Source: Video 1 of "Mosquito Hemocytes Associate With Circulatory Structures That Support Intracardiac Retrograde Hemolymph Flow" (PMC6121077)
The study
The authors examine hemocytes (insect blood cells) on the dorsal vessel of adult female malaria mosquitoes, Anopheles gambiae. The abdominal heart periodically alternates its contraction direction, toward the head (anterograde) or toward the posterior of the abdomen (retrograde). They study two sites linked to retrograde flow: the thoraco-abdominal ostia, a pair of valves at the junction of thorax and abdomen, and the posterior excurrent openings of the heart.

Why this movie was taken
It is the intravital recording of the thoraco-abdominal ostia region. A live, restrained mosquito, dorsal side up, is imaged through the dorsal cuticle by epifluorescence at 100X. Hemocytes were labelled by injecting CM-DiI (red). The file opens with a title card, which says the video is in real time. Coloured crosses appear in the frames; they probably mark individual tracked hemocytes, but the available text does not explain them. Infection status, frame interval, scale and image orientation are not stated.

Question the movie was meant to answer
How do hemocytes move in the region of the thoraco-abdominal ostia, along which routes, and do they stay there?

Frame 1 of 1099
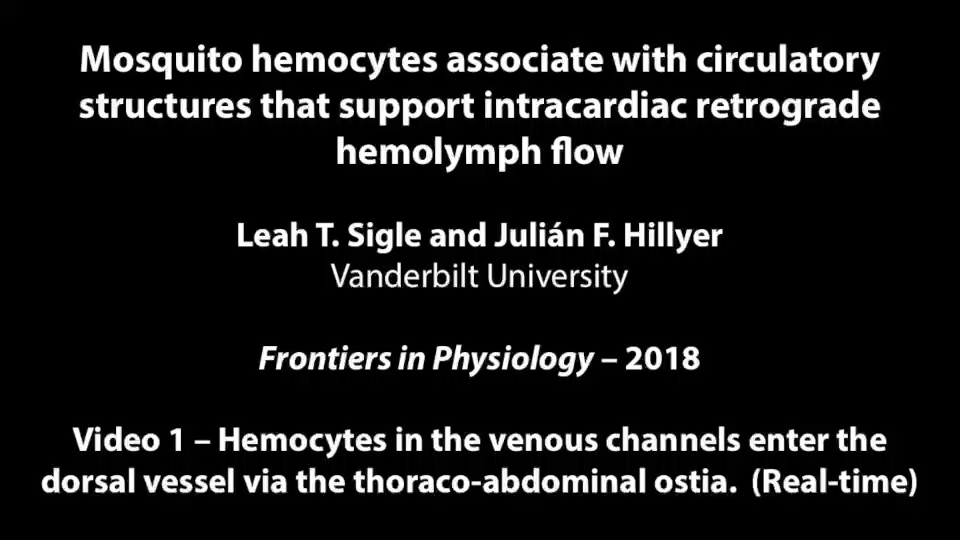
The mosquito's open circulation bathes its organs directly in hemolymph, propelled chiefly by the dorsal vessel, a muscular tube divided into an abdominal heart and a thoracic aorta. From other work in *Anopheles*, anterograde beating draws hemolymph in through paired abdominal ostia and expels it near the head. When the contraction wave reverses, the heart instead fills through the single pair of thoraco-abdominal ostia and empties through the posterior excurrent openings. Venous channels are thought to deliver thoracic hemolymph to those anterior valves, so this junction should be a busy inlet only during retrograde beating.

Hemocytes, the immune cells that phagocytose microbes and drive melanization, either circulate with this flow or attach to tissues as sessile cells. CM-DiI labels their membranes, so carried cells should reveal the flow routes, while any that stay put despite the current are probably adherent. The recording can thus test whether cells merely pass the valves or settle there.

The heart's current direction and the hemocytes' behaviour are still unknown, because this frame is only a title card. It states the authors' conclusion, that hemocytes in venous channels enter the vessel through these ostia, and the real-time playback means that cell speeds should reflect actual transport.

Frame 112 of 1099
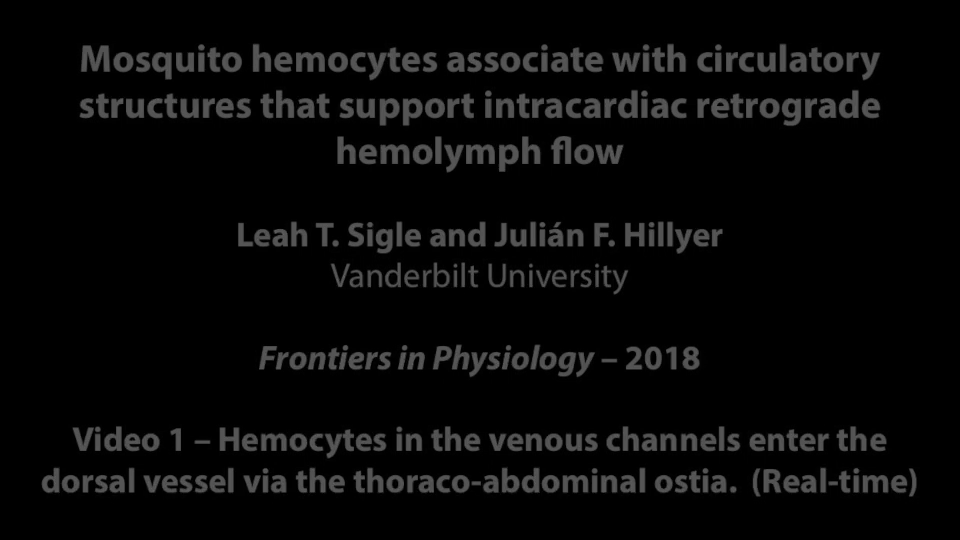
The mosquito's circulation has not yet come into view: the title card only fades, so no hemocyte, ostium or heartbeat can be read from this stretch, and the dimming says nothing about CM-DiI signal. The heart's direction, and whether any hemocytes are attached near the valves, therefore remain open.

When the recording begins, the most telling evidence will be how the cells move, not just where they are. Hemocytes drawn in by a retrogradely beating heart should converge on the thoraco-abdominal junction from the sides, probably advancing in pulses as the heart relaxes and refills, then turn toward the posterior abdomen once inside the vessel. Anterograde beating should instead carry cells within the vessel toward the head, with little entry here. Attached cells would only rock in place with the heart wall.

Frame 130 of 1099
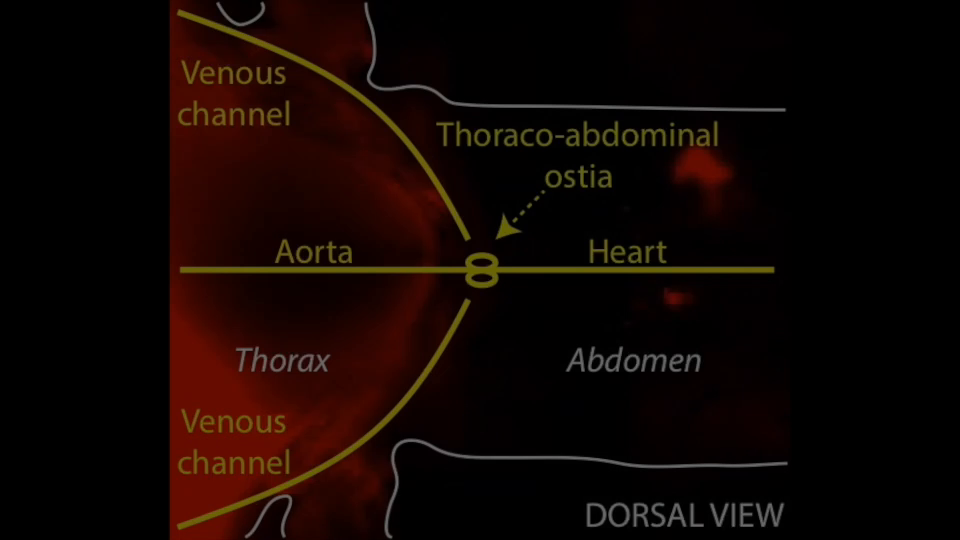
The mosquito's circulatory plumbing now comes into view as the authors' labelled map, with the thorax toward the head and the abdomen behind it. Two venous channels curve along the posterior thorax, one on each side, and converge on the paired ostia where the midline aorta meets the heart. This layout would let a relaxing, retrogradely beating heart draw thoracic hemolymph in from both sides, but the drawn lines mark anatomy, not observed flow.

The broad thoracic glow probably combines cuticle autofluorescence with out-of-focus CM-DiI, so it cannot be read as hemocyte density. Two brighter abdominal patches flanking the heart line are probably clustered sessile hemocytes: in earlier *Anopheles* work CM-DiI labelled hemocytes and not other cell types (PMC3510235), which makes dye in pericardial cells less likely, though autofluorescent tissue remains possible. No cell can yet be seen travelling, and the heart's direction remains unknown. Cells entering here during retrograde flow should leave the channels, cross the ostia and run posteriorly along the heart line.

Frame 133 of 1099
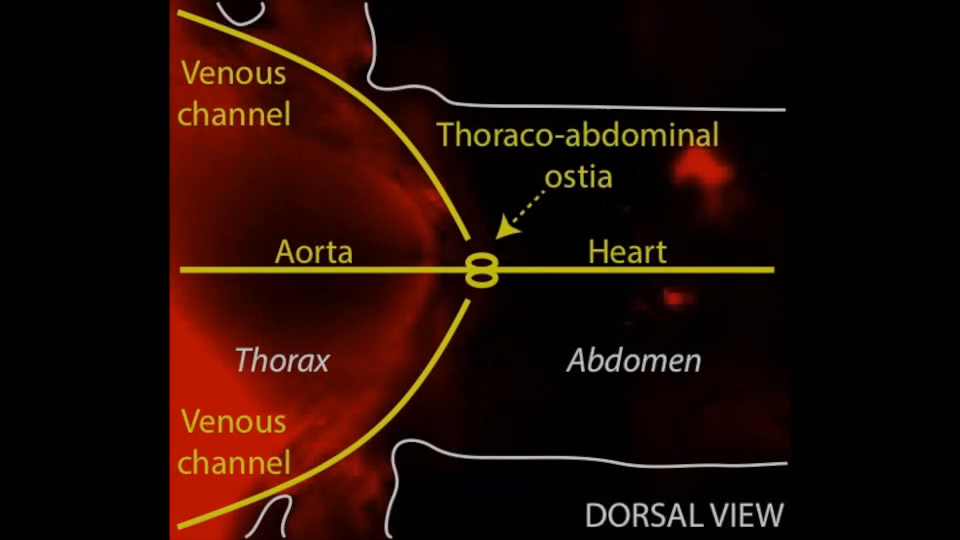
The mosquito's circulation shows no visible change here: drawn labels and tissue brighten together as the picture fades in, so the rise reports neither more CM-DiI uptake nor hemocytes arriving. No cell can be followed along either venous channel or through the ostia. This does not mean that flow has stopped, because the interval is only a few frames, possibly shorter than one heartbeat, and the map may be a still image.

The clearer view separates the two patches. The smaller lies close beside the midline, where sessile hemocytes attached near the heart could sit. The larger lies a little over halfway from the midline to the body margin, too lateral to be on the narrow heart tube, so hemocytes attached to the body wall or fat body are likelier. Both keep their positions, but so brief a view cannot establish adhesion.

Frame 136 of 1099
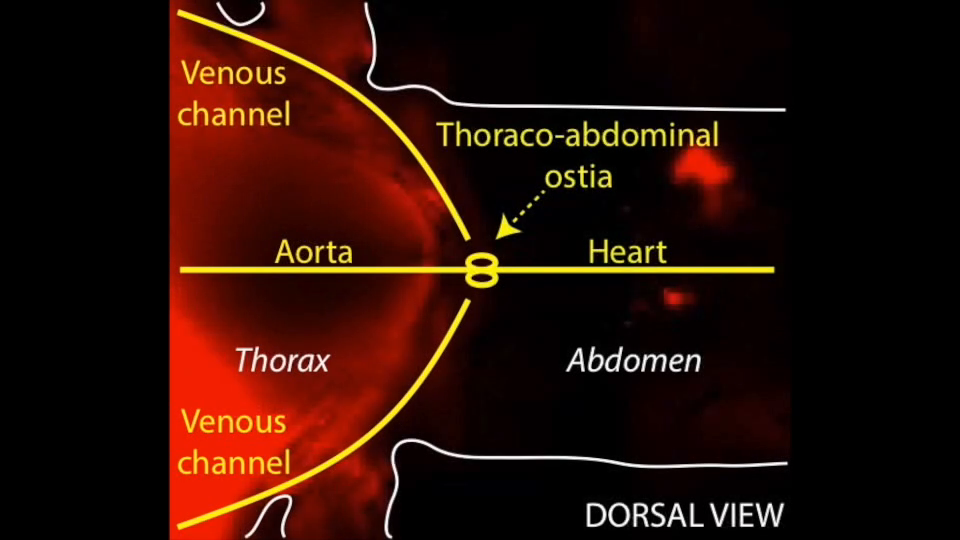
The mosquito's circulation again shows no visible change: thorax, abdominal patches and drawn labels brighten together as the fade-in finishes, with no hemocyte moving along a venous channel or through the ostia. With every structure holding its place over so few frames, a paused heart, a moment between beats and a still image all look the same, so the heart's direction remains unknown.

At full brightness, the thorax is much brighter on one side than the other. This probably reflects uneven tissue staining, cuticle autofluorescence or a tilted body rather than more hemocytes there, since circulating hemolymph should spread the cells to both sides. The glow could hide labelled cells in the outer part of that venous channel. Hemocytes should be easiest to detect near the ostia and in the darker anterior abdomen, so a cell first seen there need not have started there.

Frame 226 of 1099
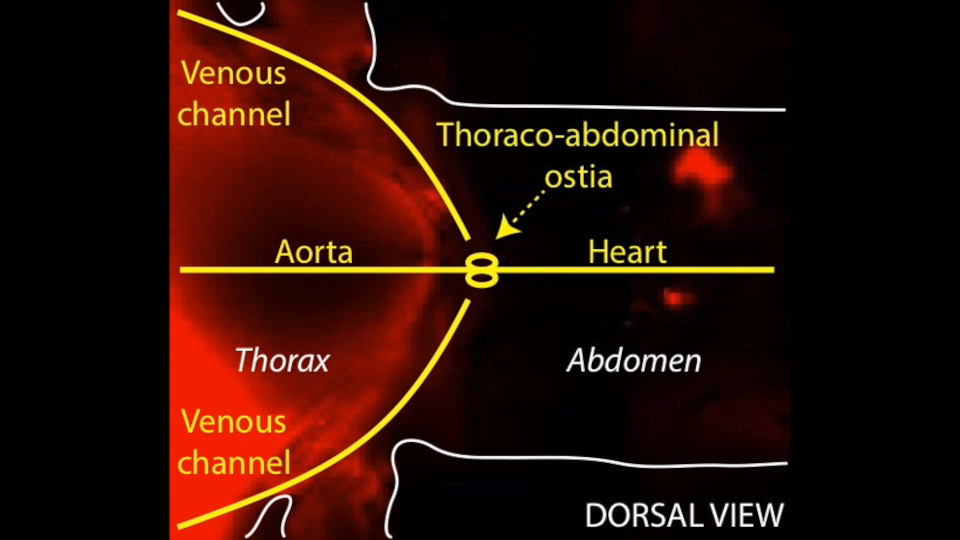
The mosquito's circulation shows no visible change over these 90 frames: no hemocyte moves along a venous channel or through the ostia, and the abdominal patches do not shift or rock. If the file plays at an ordinary 25 to 30 frames per second, this is about three seconds. In other work the *Anopheles* heart beats roughly one to two times per second, so several contractions should have tugged the patch beside the midline or at least moved nearby tissue.

Such complete stillness makes a brief gap between beats unlikely and favours a held still image over a paused heart, though mosquito hearts can stop briefly. The patches' constancy therefore cannot count as evidence that hemocytes are adherent there, and the heart's direction remains unknown. Once live recording begins, this view can serve as a baseline: signal that keeps its place through beating would suggest sessile cells or stained tissue, whereas newly appearing, moving spots would be candidate circulating hemocytes.

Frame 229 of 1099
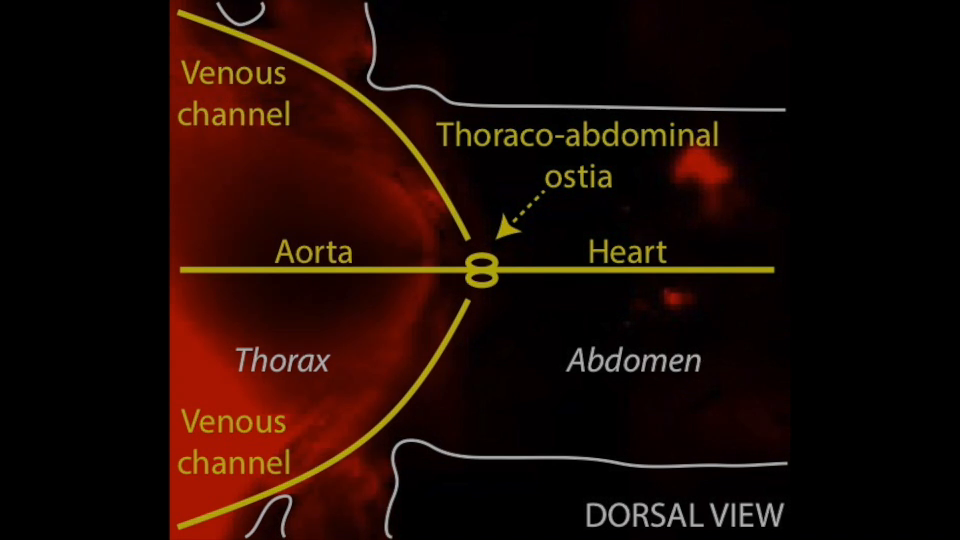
The mosquito's circulation shows no visible change: thoracic tissue, abdominal patches and drawn labels all dim together over three frames, which is an editing fade and not a loss of CM-DiI or a departure of hemocytes. No cell moves along a venous channel or through the ostia, and neither abdominal patch shifts, so the heart's direction remains unknown.

Because the anatomical map is fading as one picture with the tissue beneath it, the held-image reading from the last note still fits best, and the hemocytes' real behaviour has probably not yet been shown. When the recording follows, its first few beats should be the most useful. Signal that stays with the tissue through contractions would point to sessile hemocytes or stained tissue, while spots travelling from the thoracic sides toward the junction would point to hemolymph drawn in by retrograde beating.

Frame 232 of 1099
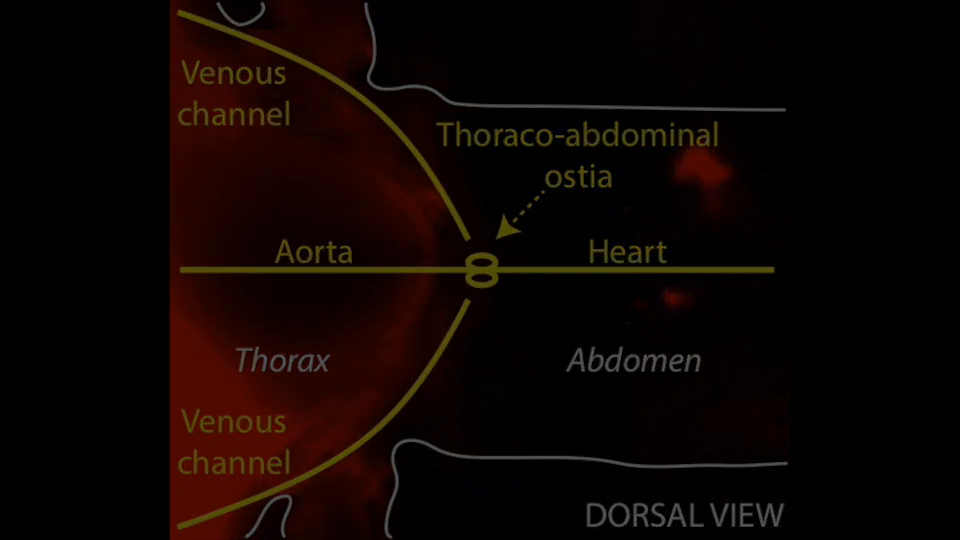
The mosquito's circulation shows no visible change: the thorax, both abdominal patches and the anatomical map go on dimming together without shifting, so neither the heart's beat nor any hemocyte's movement can be read here. The fade carries no information about CM-DiI or cell number.

Three frames would probably cover only a fraction of one heartbeat, so even in live footage this stretch could miss the filling phase, when relaxing heart muscle should draw hemolymph through the ostia. The heart's direction, and whether hemocytes remain attached beside these valves, are still open.

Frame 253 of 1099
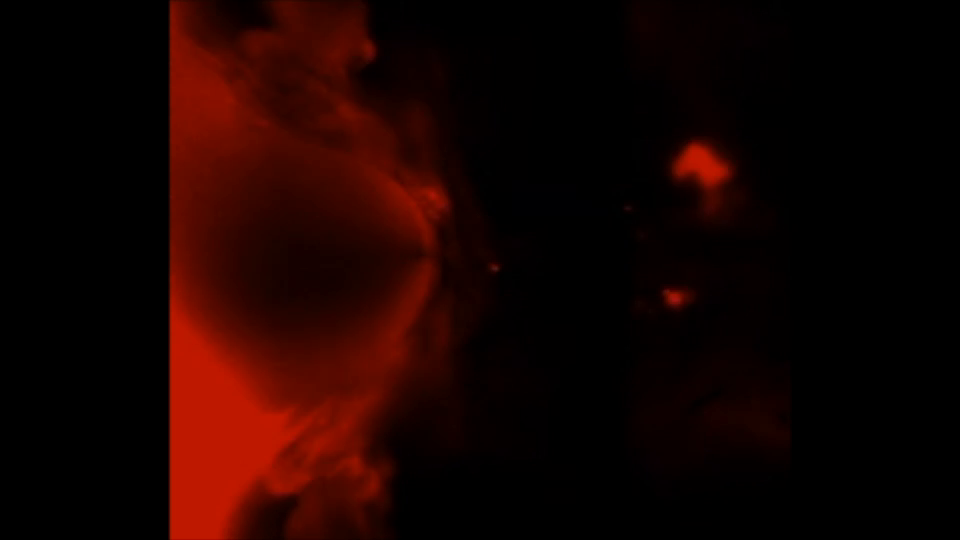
A labelled point now stands out on the midline at the thoraco-abdominal junction, where the map placed the ostia. It is compact enough to be a single CM-DiI-labelled hemocyte, and its position fits a cell at the valves or just inside the anterior heart. Whether it has just been drawn in, is leaving toward the head or is attached beside the valve cannot be told from one view, and the drawn ostia could have hidden it earlier. The heart's direction therefore remains unknown.

A fainter point in the anterior abdomen, off the midline, could be another hemocyte, perhaps free in the hemocoel. Both abdominal patches keep their shape and place relative to the map, which favours sessile hemocytes or stained tissue, although beating has not yet been seen. With the labels gone, brighter texture appears along the posterior thoracic margin, where the venous channels run; it is probably stained tissue or cuticle, and individual cells cannot be separated there.

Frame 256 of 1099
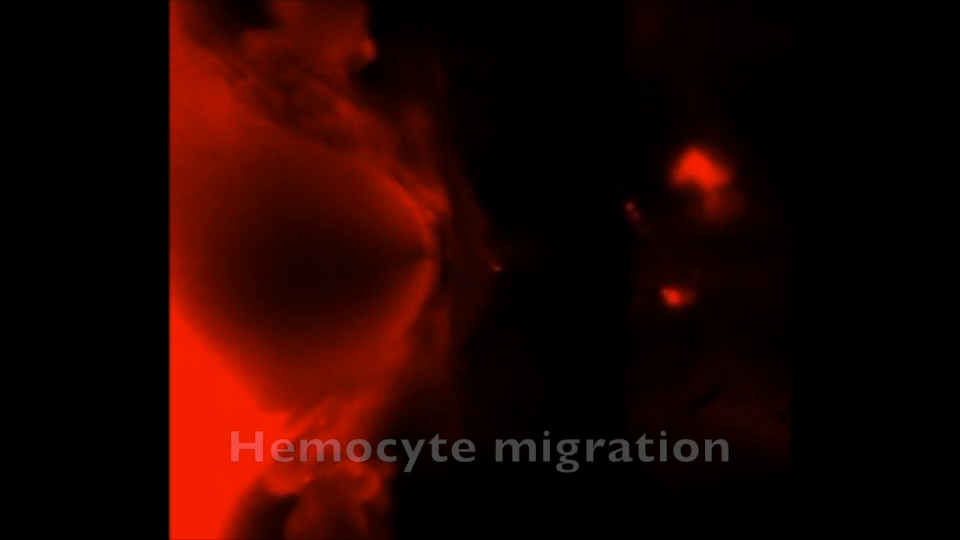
The mosquito's abdominal tissue is now moving while the thorax stays still, the first sign that this is live recording. The patch nearer the body margin dips toward the midline and partly returns, and the patch beside the heart alters its outline slightly. Local tugging by the heart, its alary muscles or abdominal body-wall muscle could do this. Three frames cannot separate these or give the contraction wave's direction.

The patches move a little but are not carried off, which fits sessile hemocytes or stained tissue anchored to a moving wall. The point at the thoraco-abdominal junction likewise barely shifts, so it is not being swept through the ostia at this moment, although a circulating cell could pause between pulses. In the anterior abdomen, a second point appears right beside the faint one, where nothing was visible a frame or two earlier; a dimmer point already present lies separately, farther toward the midline. The newcomer is probably a hemocyte drifting past or moving into focus.

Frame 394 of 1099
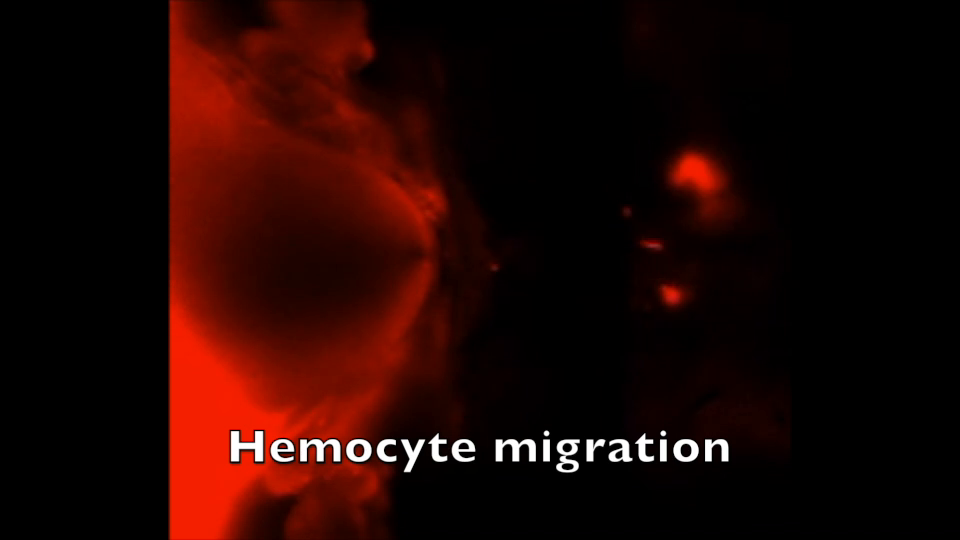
Hemolymph now appears to deliver hemocytes along one venous channel to the thoraco-abdominal ostia while a regular beat tugs the abdomen. The two patches, on opposite sides of the heart, are pulled toward the midline together about every 16 frames, near two per second if playback is 30 frames per second. That matches *Anopheles* heart rates near 2 Hz (PMC13542457), but ventral abdominal contractions run at a similar rate (PMC2944847), so the muscle responsible is not settled.

A CM-DiI-labelled cell sits in the channel for most of a second (frames 271-291). Probably the same cell then appears beside the resident junction cell (303-307) and is gone by 309; entry through the valve or loss of focus would look alike. A second cell in that channel disappears at 331. Another spot rocks beside the midline patch for about a second (315-353), swinging toward the midline with each beat and sliding back, so it is probably in the hemocoel beside the heart.

At 393 a cell streaks near the heart line, elongated along the body by its speed, direction unknown. The junction cell and both patches only rock in place through some nine beats, which makes attachment likely.

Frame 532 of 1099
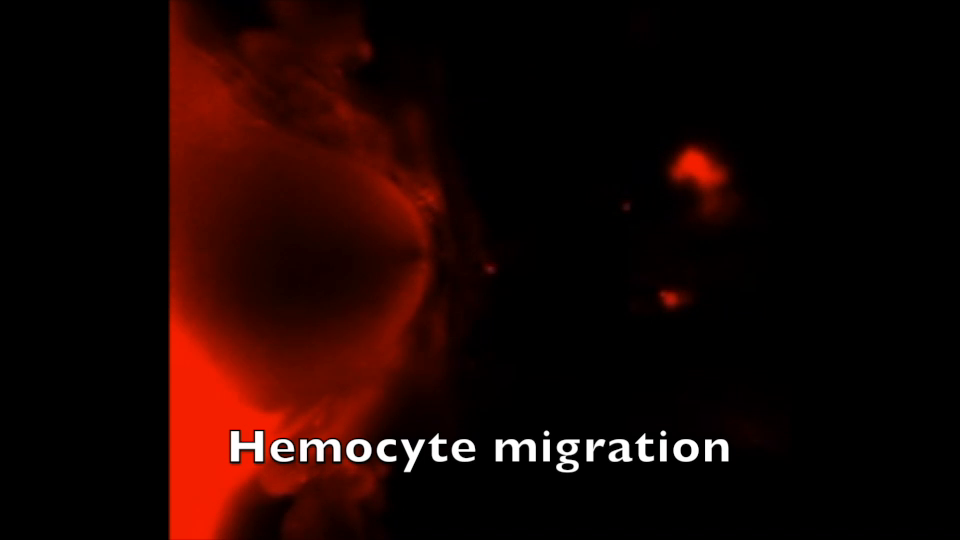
A hemocyte on the opposite side moves toward the thoraco-abdominal ostia by ratcheting with the abdominal beat. The CM-DiI-labelled cell, lateral to the junction along the thoracic margin, jumps inward at each pull of the patches toward the midline, then slides most of the way back before the next. Over seven beats it nets roughly a third of its distance to the junction cell. This is one cell seen almost continuously, moved back and forth by hemolymph or tethering tissue, not a steady stream. Because the jumps coincide with the tissue pull, simple refilling between beats need not be their cause.

The beat then falters: after steady 16-frame intervals there is a gap of about 30 (frames 495-525), a second at ordinary playback speed, and the cell hovers until the next pull. A pause or reversal of the heartbeat could do this, but no contraction wave is resolved.

A labelled spot appears briefly just behind the junction near the heart line (397-405), headward of the earlier streak; if it is the same cell it travelled headward, but it was not followed between. The junction cell and patches stay anchored. A field-wide drop in brightness (about 465-493) makes faint cells harder to see afterwards.

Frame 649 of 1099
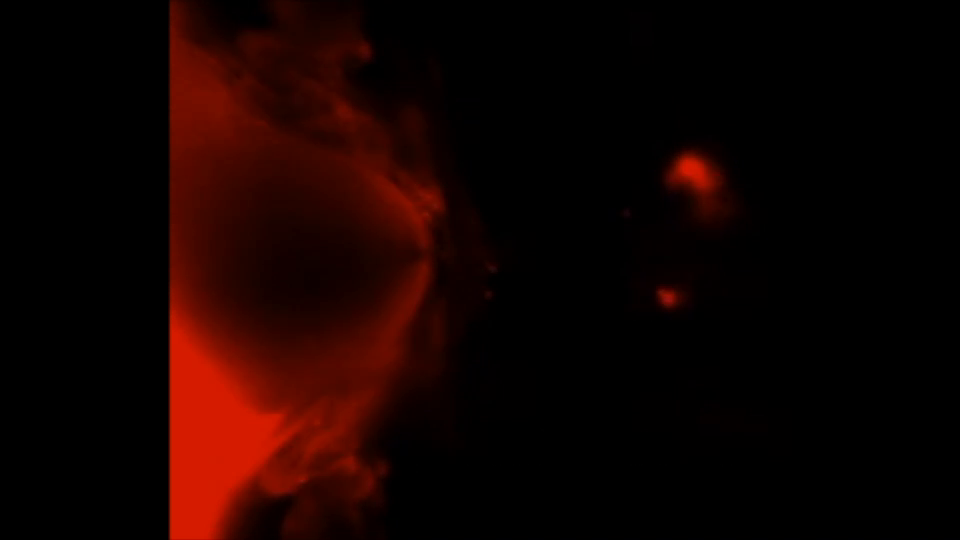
A labelled hemocyte is carried from one venous channel to the side of the thoraco-abdominal ostia, one beat at a time. The CM-DiI-labelled cell on the thoracic margin leaps toward the midline at every pull of the abdominal patches and slips partly back between pulls. As the beat recovers from its pause, with intervals shortening from about 30 frames to 22, 20 and then 14, its gains grow, and it covers about three quarters of its remaining distance to the junction cell in some three seconds at ordinary playback speed. Pulsed flow driven by the heart or abdominal wall explains this better than crawling, although the tissue's own movement contributes.

Once close beside the junction cell, its steps shrink to small rocking for about a second. It may be outside a valve, in slower flow or touching tissue. It is not seen entering the heart, so the heart's direction remains inferred.

The resident junction cell and both abdominal patches only rock in place, further supporting attachment. The newcomer has not stayed long enough to count as sessile. The final general dimming, with the caption gone, is an editing fade.

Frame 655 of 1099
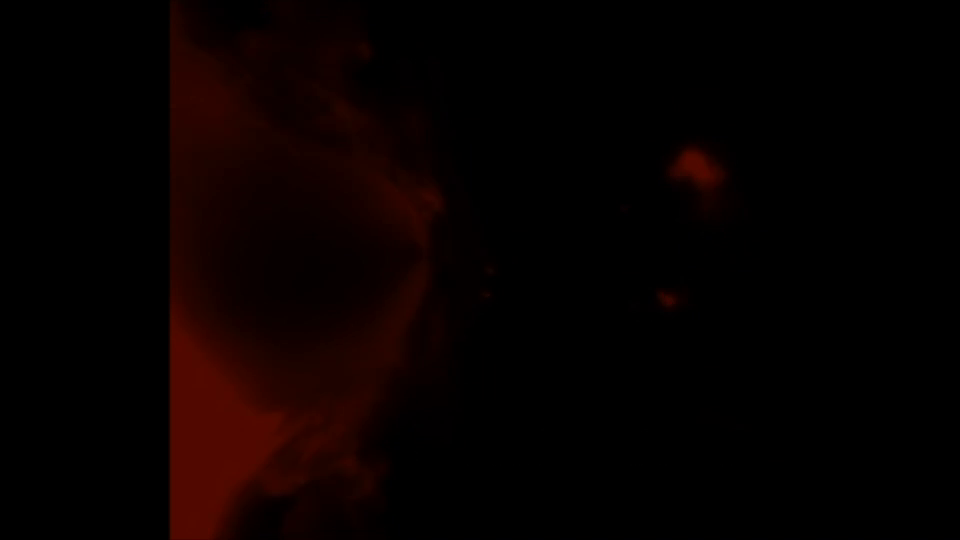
The mosquito's circulation shows no clear new event here. The resident cell at the thoraco-abdominal junction and the newcomer beside it both keep their places while every structure dims together in an editing fade, with no loss of CM-DiI or departure of hemocytes. The faint off-midline abdominal point drops out only because it is the dimmest, so its disappearance says nothing about that cell.

At ordinary playback speed this is about a fifth of a second, probably less than one heartbeat. The newcomer's hold therefore lengthens only slightly, and it could still be waiting for the next filling pulse, touching tissue at the inlet or beginning to adhere. The clip fades before showing whether it enters the heart, so this approach supports venous delivery toward the ostia without proving entry. The abdominal patches shift no more than tissue jitter, which fits anchored cells or stained tissue.

